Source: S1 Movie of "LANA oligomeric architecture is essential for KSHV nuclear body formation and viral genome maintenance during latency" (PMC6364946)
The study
Kaposi's sarcoma-associated herpesvirus (KSHV) persists in latently infected cells as circular DNA genomes in the nucleus. The viral protein LANA binds the terminal repeats of this DNA and is needed to maintain it. The authors fused RFP to the N-terminus of LANA within a cloned KSHV genome (BAC16), made stable human iSLK cell lines carrying it, and also studied LANA mutated at the interface through which its DNA-binding domains join together.

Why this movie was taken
It is the original live recording of iSLK cells with Bac16-RFP-LANA; the caption mentions no mutation. Red is RFP-LANA; grey is phase contrast, merged in a single panel. Confocal, 40X objective. The methods give stacks of 34 sections, 0.8 µm apart, every 10 min over 48 h at 10 locations; how much of this the file covers, and how the stacks were projected, is not stated. No clock or scale bar is visible in the frames supplied.

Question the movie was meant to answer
How is RFP-LANA distributed in living cells, and does its distribution change over time, including when cells divide?

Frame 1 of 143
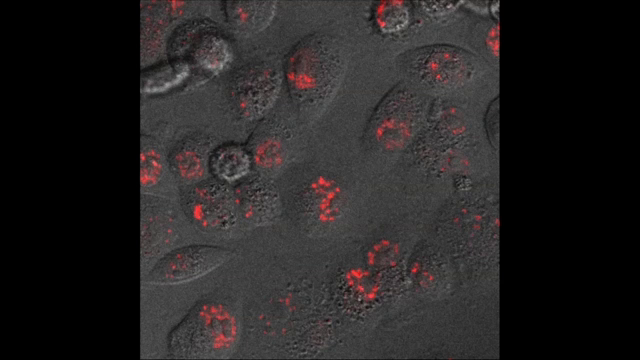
These human iSLK cells are latently infected with KSHV, whose genomes persist in the nucleus as circular DNA episomes. From other work, LANA binds the terminal repeats through its C-terminal domain, while its N-terminus docks on host nucleosomes [PMC4982378]. LANA thereby tethers the viral DNA to chromatin, supports its replication with host factors, and lets it ride into daughter nuclei at mitosis. LANA spreads broadly over chromatin when no episomes are present and concentrates into dots at episomes when they are [PMC4982378], so each RFP-LANA dot probably marks one episome or a cluster of them. The dots report LANA, not DNA directly. The recording tests whether this arrangement is stable or is reshaped over time and through division.

At the start, most RFP-LANA sits in discrete nuclear dots, as expected if it is mainly bound to episomes. The upper cell also shows a faint haze in the half of its nucleus opposite its dense patch, so a minor pool is unbound or thinly spread on chromatin. The load differs between neighbours: some nuclei hold a few faint dots, others dozens, some merging into bright patches, which suggests unequal inheritance or expression. In several nuclei the dots ring a dimmer interior, perhaps because they lie near the envelope or avoid nucleoli. Most cells are spread and in interphase. The central cell's dots form an irregular elongated band, possibly on condensing chromosomes, but one frame cannot establish mitosis; the few rounded cells could be dividing or dying.

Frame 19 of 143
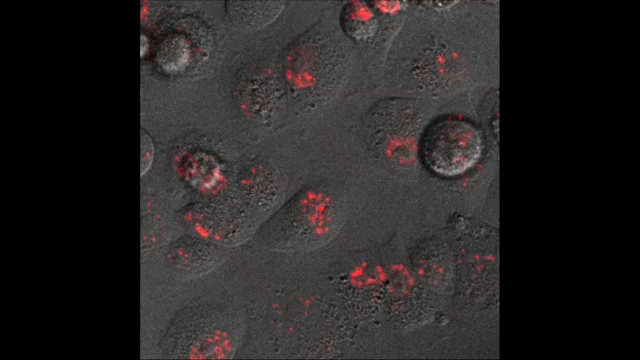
The infected cells keep their LANA pattern through this interval, as expected if episomes are tethered to chromatin that moves little in interphase. Nuclei glide, turn and change shape, yet a heavily loaded nucleus stays heavily loaded and a sparse one stays sparse. The dense cluster at one side of the nucleus in the upper cell and the bar-like patch in the cell at lower left also persist, with no visible further spread of RFP-LANA into the nucleoplasm. Smaller dots shift, but nuclear rotation or focus could explain that.

The central cell stays spread and does not divide. Its dots shuffle, but the array keeps nearly the same overall extent (within about 10%), so LANA is not yet being gathered by condensing chromosomes and my suggestion of condensation was probably premature. In the left cluster, two similarly speckled nuclei are drawn together beneath or around the rounded cell between them, probably through cell movement and retraction. The large rounded cell at right migrated in over two dotted nuclei, so the dots across it may belong to cells beneath. I see no clear division yet.

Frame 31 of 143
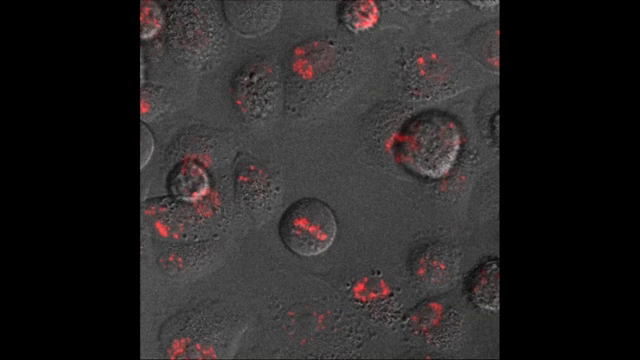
The central infected cell enters mitosis and carries its RFP-LANA onto what is almost certainly the metaphase plate. It keeps a scattered interphase-like array while spread, then retracts into a smooth sphere from one image to the next as the dots draw together; they now form a narrow, lumpy bar across the cell's middle, and the array covers over 40% less area than before rounding. Rounding probably reflects loosened adhesions and rising cortical tension. The dots most likely gather because LANA rides on condensed chromosomes that spindle microtubules align. There is no host-DNA marker, so the plate is inferred from the bar's shape and position.

The rest of the rounded cell stays nearly free of signal, although the nuclear envelope has presumably broken down, so most detectable LANA is not released. This supports chromosome tethering, and the separate lumps suggest that clusters persist; one small dot lies just off the bar. Segregation has not yet begun.

Most neighbours keep their individual interphase patterns, so the reorganization is specific to the mitotic cell. At lower right, a sparsely dotted cell also rounds up at the end of the interval, but its few dots form no plate, so rounding alone does not mean division. The large rounded cell at right slides further over a neighbour's dotted nucleus.

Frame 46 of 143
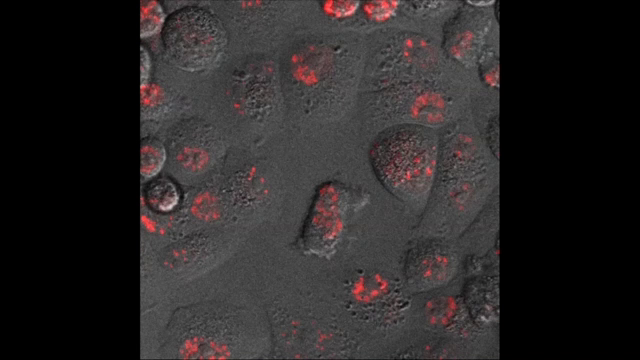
The infected central cell goes through anaphase and cleavage and delivers RFP-LANA to both daughters. The plate persists into one more image and in the next has already split into two bars on either side of a deep furrow, with no obvious signal left between them. Each new image fills three frames, so if images are 10 min apart metaphase lasts between 10 and 30 min. LANA, and presumably its episomes, most likely rides the separating chromatids. The two sets carry nearly equal RFP-LANA signal (about 47:53, then 49:51), which fits roughly even sharing of the protein, although overlapping clusters prevent a count of genomes.

The bars soon open into rounded, dotted arrays, one clearly ring-like, as expected when chromatin decondenses and nuclei re-form. Clusters therefore persist through division and are rearranged rather than dispersed. The daughters then respread with ruffled edges, still pressed together. Near the right edge, a second cell almost certainly divides: it rounds up, shows a LANA bar late in the interval, and one image later two dotted cells lie there.

The cell that rounded at lower right does the opposite. It forms no plate, its dots give way to a weak smear, and it breaks into a coarse, blebbed mass, probably dying. The large rounded cell at right flattens and moves off its neighbour, whose nucleus keeps the bright crescent; some scattered dots travel with it.

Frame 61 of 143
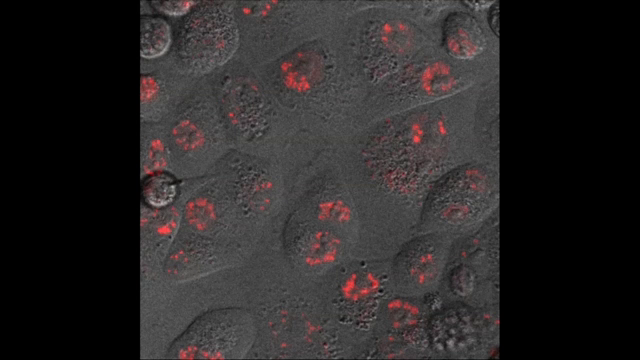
The newly divided pair settles back into interphase, and RFP-LANA stays in discrete clusters as the daughter nuclei are rebuilt. The cells lose their ruffled edges and flatten quickly, then the two crowded arrays move apart more gradually into distinct nuclei with comparably many dots around dimmer interiors, probably nucleoli or LANA-poor chromatin. Diffuse signal does not rise visibly, so LANA apparently remains bound through nuclear re-formation. Both nuclei now seem to share one outline: the daughters may overlap closely, or the furrow may have regressed to leave a binucleate cell, so I would hold my claim of completed division open.

The large migrating cell spreads further, exposing a smooth nucleus flanked by bright LANA clumps. Its fainter specks follow the granular cytoplasm instead, so the scattered dots I called its own may partly be autofluorescent or vesicular material rather than episome-bound LANA.

Undivided neighbours keep their horseshoe, ring and sparse patterns, which suggests that interphase reshuffling is slow.

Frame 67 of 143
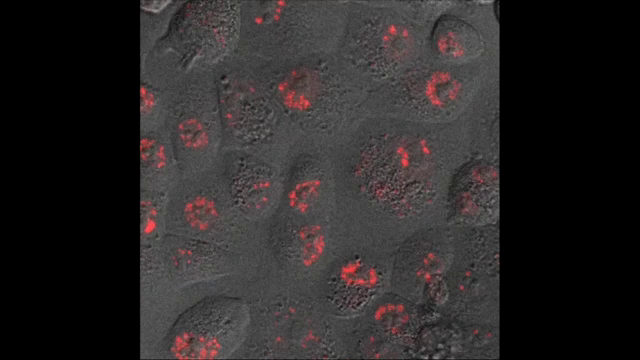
The newly divided pair continues its return to interphase, and RFP-LANA clusters spread out with the re-forming nuclei instead of dissolving. The upper daughter's compact block opens into a crescent around a dimmer interior, while the lower array lengthens and the two nuclei move about a quarter further apart. Chromatin decompaction and nucleolar regrowth would probably push clusters outward this way, though nuclear rotation would look similar. I still see no clear boundary between the daughters, so cytokinesis stays unresolved.

Older interphase nuclei hold their ring, horseshoe and paired-clump patterns even as they drift, and in the large granular cell the clumps keep their arrangement while the surrounding granules shift. That cell's nucleus shows a faint haze like the one that persists in the upper crescent-bearing cell, so a minor diffuse LANA pool, perhaps unbound or thinly spread on chromatin, is present in more than one cell.

The rounded cell at the left leaves abruptly, while the dotted nuclei beside it remain: they belonged to attached neighbours. It may have died or simply detached.

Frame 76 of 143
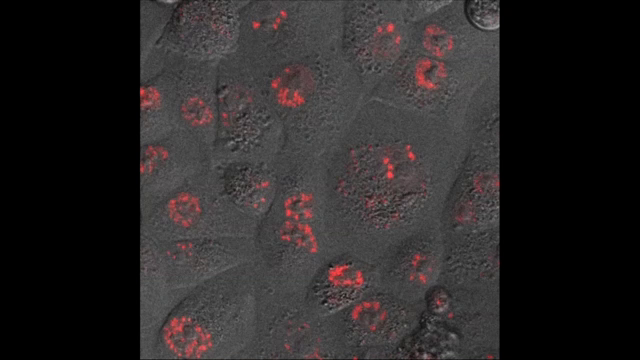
The infected cells are mostly in interphase and hold their LANA clusters in place within each nucleus while the nuclei themselves travel. The recently divided pair reverses its separation: the two nuclei close the gap and abut, yet each keeps its own crowded array around a dimmer interior. A shared cytoskeleton in one binucleate cell could draw them together, but so could two overlapping daughters, so their spacing does not settle whether cytokinesis finished.

At upper right, the compact cell beside the ring-bearing cell is one of the two cells left by the second division near the right edge. It now flattens, and its tight cluster of dots opens into a ring around a dimmer interior, the same course the first pair took. Post-mitotic spreading and nuclear rebuilding happen together here, so either could be opening the array; LANA needs neither to be released nor added.

In the large granular cell, the row of bright clumps and its separate partner persist while the cytoplasmic specks rearrange, further separating stable nuclear LANA from that granular signal. I see no new mitosis.

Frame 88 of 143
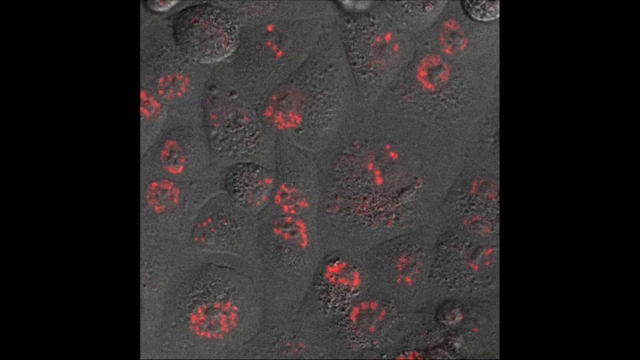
The infected cells stay in interphase, and whole nuclei turn while their LANA clusters keep their relative positions. The sparse cell near the top shows this best: its short row of bright clumps holds its spacing and number while the row swings through roughly a right angle, slowly at first and then steadily. Cytoskeletal forces acting through the nuclear envelope probably rotate the nucleus, carrying chromatin-tethered clusters with it, so much of the apparent dot movement need not be LANA rebinding.

The heavily loaded cell at lower left moves inward, and its rounder array becomes a broad oval ring, more likely from nuclear deformation or tilt than from new binding. The recently divided pair stays side by side as two separate arrays, so their fates remain unresolved.

The granular cells at upper left and left of the pair become more compact, but neither gathers its dots into a plate, so retraction or stress is as plausible as approaching mitosis.

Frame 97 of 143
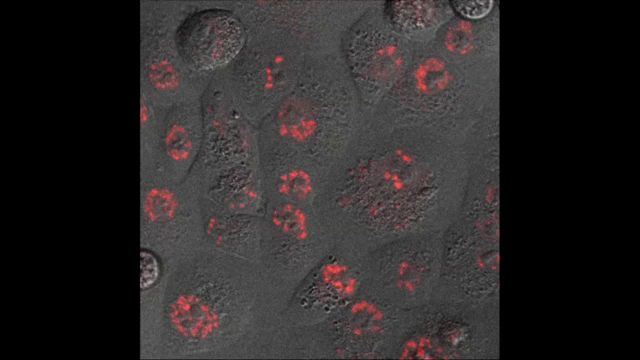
The granular cell left of the recently divided pair flattens again without dividing, so its compaction was a reversible retraction, not an approach to mitosis. It loses its rounded edge early and then keeps spreading, while its bright elongated clump and the smaller dots below persist, as expected if changes in adhesion and cortical tension reshape the cell without releasing LANA from chromatin. The upper-left granular cell stays rounded, with weak, scattered signal and no plate. That argues against a normal metaphase but does not distinguish stress from delayed division.

In the pair, the upper array opens into a rounder ring and a narrow gap returns between the nuclei. Their contact was therefore temporary and says little about whether they share one cell.

The sparse nucleus near the top keeps turning and drifting, with its three-clump row and separate partner intact. The lower-left array migrates and changes from a broad ring to a more filled pattern, probably through nuclear tilt or reshaping.

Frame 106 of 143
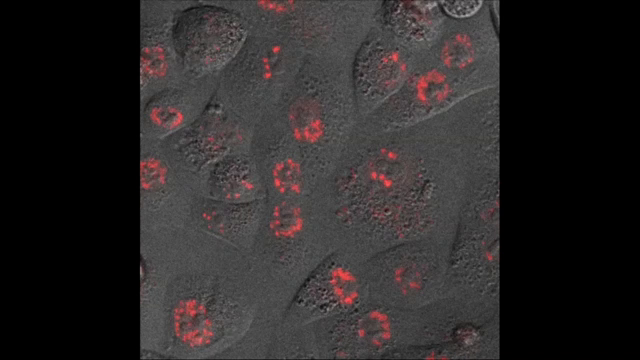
The infected cells remain in interphase, and their nuclei are carried and reshaped by migrating cells without losing their LANA clusters. The ring-bearing cell at left shows this best: its nucleus moves up and outward and goes from an upright oval, through a tilted and then a rounder shape, to a flattened transverse oval, with the dots still at its rim. The change advances with every new image rather than in one burst. Cytoskeletal pulling during migration probably deforms or turns the nucleus, and chromatin-tethered LANA follows.

In the recently divided pair, the nuclei move about a fifth further apart, though the gap narrows again at the end, and the lower array closes from a bent band into a fuller ring. Distance alone does not show whether they lie in two daughters, and I still see no boundary between them.

The upper-left granular cell loses some of its roundness and gains a pointed edge without forming a plate, which favours retraction or stress over delayed mitosis. The sparse nucleus nearly stops turning, its clumps intact.

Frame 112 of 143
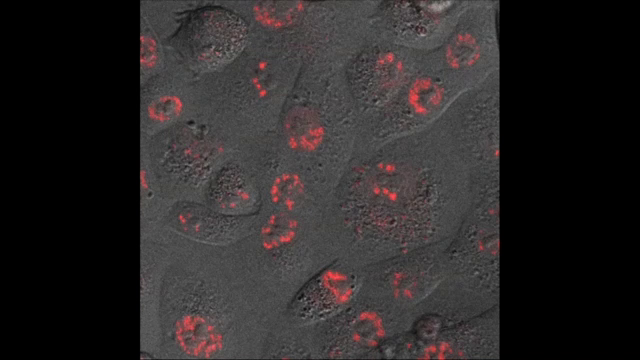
The recently divided pair migrates as a unit while both nuclei keep their crowded LANA rings. Both nuclei move the same way and their spacing hardly changes, with a brief narrowing of the gap that reopens. The lower array tilts, its brightest dots staying along the far rim. Nuclear turning or deformation by the cytoskeleton probably does this, with chromatin-tethered LANA carried along. Without a visible boundary between the nuclei, I cannot say whether they lie in one cell or two.

The sparse nucleus near the top moves several clump-widths, yet its three-clump row and separate partner travel as a unit.

The upper-left granular cell ends with its edge drawn in, leaving thin spikes that are probably retraction fibres, and still forms no plate. In the spindle-shaped cell below the pair, the bright bent LANA array swings by about 20 degrees within the nucleus's narrow cell but covers almost the same area, so the nucleus is turning or tilting. It shows none of the shrinkage that accompanied plate formation in the mitotic cell, and the cell has not rounded up.

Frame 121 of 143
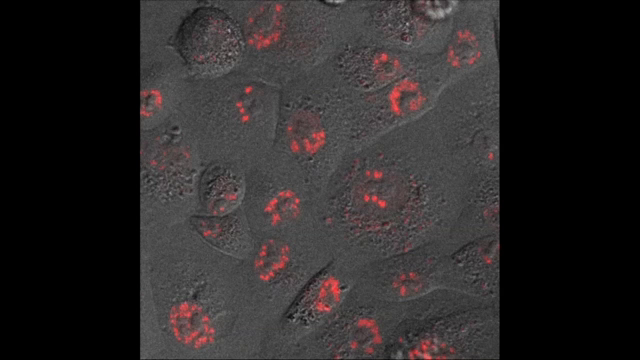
The infected cells keep reshaping without dividing, and LANA clusters follow their nuclei. In the spindle-shaped cell below the recently divided pair, the bent array swings by more than 50 degrees while keeping its length, width and dim interior, and the cell stays elongated. Its changing look is therefore mainly a turning nucleus carrying fixed clusters, not chromatin condensing and reopening.

The pair parts again over successive images, leaving a clear gap, with both crowded rings intact. Their nuclei evidently move independently, which leans toward two daughters, though I see no definite boundary between them.

In the large granular cell, the cytoplasmic granules gather around the nucleus and expose its faint LANA haze, while the upper pair and lower row of three clumps keep their arrangement. The sparse nucleus near the top travels with its clump pattern intact. The upper-left granular cell draws in most of its spikes and rounds further, still without a plate, so stress or detachment remains more plausible than mitosis.

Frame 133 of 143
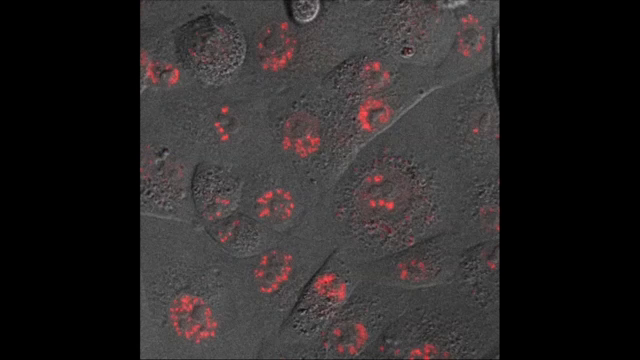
The infected cells remain in interphase, and their nuclei travel with LANA patterns largely intact. At upper right, the heavily loaded nucleus and its sparser neighbour shift inward as the nearby cell margin becomes more concave. The first keeps its thick C-shaped array open the same way, so it is carried more than rotated, probably by actomyosin or microtubule forces on its envelope. The sparse nucleus near the top also drifts with its three-clump row and separate partner unchanged.

In the spindle-shaped cell, the oval LANA array turns from upright to transverse within one image step and stays about the same size, while the cell remains elongated. A rotating nucleus explains this; no condensation is needed.

The recently divided pair separates further, both rings intact, to between two and three nuclear widths. A faint curved edge now runs between the nuclei, below the upper one, and each nucleus has its own patch of granular cytoplasm. This favours two separate daughters, although the edge could belong to an overlapping neighbour.

At left, the two compact cells change shape and their dotted nuclei briefly come close before parting. The upper-left granular cell spreads slightly and forms no plate. A small rounded cell without dots enters at the top, probably detached or dying.

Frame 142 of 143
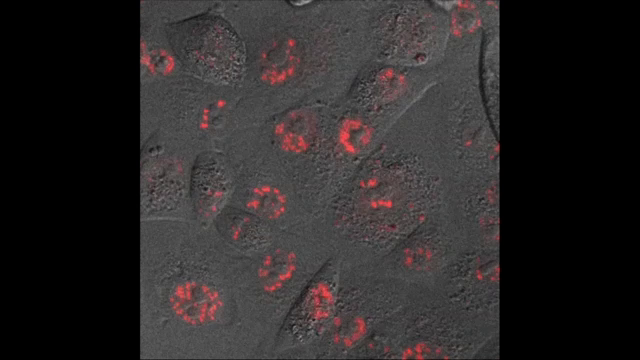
The infected cells end the recording in interphase, with nuclei still being moved and reshaped while their LANA clusters hold together. At upper right, the heavily loaded nucleus travels inward with its thick C-shaped array intact and parts from its sparser neighbour, so the two evidently move independently. The sparse nucleus near the top drifts outward and turns, its three-clump row swinging to nearly upright with the separate partner retained.

In the spindle-shaped cell, the transverse LANA array swings back to upright without rounding or a plate and keeps its size, again as expected from a turning nucleus. The upper-left granular cell spreads and grows a pointed corner, so its long rounding was at least partly reversible and imminent death is less likely.

The recently divided pair stays well apart with both rings intact and nearly equal LANA signal. Faint edges remain visible between the two nuclei, so two daughters are more likely than one binucleate cell, without proof. Across the movie, mitosis produced the most coordinated LANA rearrangement, while interphase clusters mostly followed their nuclei.

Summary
LANA anchors circular KSHV genomes to host chromatin, so RFP-LANA dots probably mark episomes or clusters of them. The file holds 48 distinct images, each repeated for three frames. At the stated 10 min interval it spans just under 8 h, which fits the pace of the mitosis, though the interval used in the file is unconfirmed. At frame 1 most LANA is already in discrete nuclear dots, few in some cells and dozens in others, often around a dimmer interior; a faint haze in some nuclei suggests a minor unbound or thinly spread pool. By frame 31 (about 1.7 h) the central cell has rounded up and its dots form a bar, almost certainly the metaphase plate. By frame 37 (2 h) the bar has split into two sets with nearly equal signal, which open into ring-like arrays from frame 40 and spread in interphase nuclei by frames 61–67 (3.3–3.7 h). A second cell near the right edge shows a bar at frame 43 and two dotted cells at frame 46; one of these flattens by frame 73. A sparsely dotted cell at lower right instead rounds up, loses its dots and blebs (frames 31–46), probably dying. After frame 46 I saw no further clear mitosis. Nuclei glide, turn and change shape to the end (about 7.8 h), and their clusters largely move with them, as expected of chromatin tethering.

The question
The movie answers it partly. It clearly shows RFP-LANA mainly in discrete nuclear clusters that differ between cells and persist for hours (frames 1, 46, 88, 142), in line with other work finding LANA bodies stable through the cell cycle [PMC7943007]. Interphase changes mostly follow nuclear movement and shape: the sparse nucleus near the top keeps its three-clump row and partner while turning (frames 76–142), and the spindle-shaped cell's array turns while its area varies by only about 15% (frames 97–142). In mitosis the array's area falls by over 40% as LANA gathers into a plate-like bar (frames 25–31), then it separates into two sets and re-forms dotted nuclei (frames 37–67), without visible dispersal. The paper's companion high-resolution movie shows the same sequence. However, only one division was followed well here, without a DNA or episome label. Equal signal in the daughters does not prove equal genome numbers, and projection hides overlapping dots, so the movie cannot establish genome inheritance, exact dot numbers or molecular exchange within clusters.

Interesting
1. LANA stays on one side of some nuclei: the upper cell keeps a dense crescent opposite a hazy half throughout. Episomes may stay near where they replicated or settled after mitosis. I am confident of the asymmetry, not the cause. Lamin and nucleolar markers, episome FISH and FRAP of clusters and haze would test this.

2. Neighbours keep very different loads, from about four clumps to dozens, yet the one division followed splits LANA signal almost evenly (about 47:53 at frame 37). In B-cells, KSHV genomes can form clusters of tens of molecules that are partitioned randomly [PMC8402831], which could create such differences in a minority of divisions; different LANA levels could too. The difference is clear, its origin is not. Lineage tracking, followed by episome FISH and LANA quantification in sister cells, would separate these.

3. A sparsely dotted pair of nuclei at right shares one cell outline (clearest at frames 46–79), so that cell is probably binucleate, perhaps after failed cytokinesis from stress, imaging or infection. The recently divided pair is less likely to be: its nuclei touch at frames 70–88 but end two to three nuclear widths apart, with a faint edge between them from about frame 127, and sister nuclei also come to abut in the companion movie. Membrane and midbody markers, with uninfected and unilluminated controls, would test it.

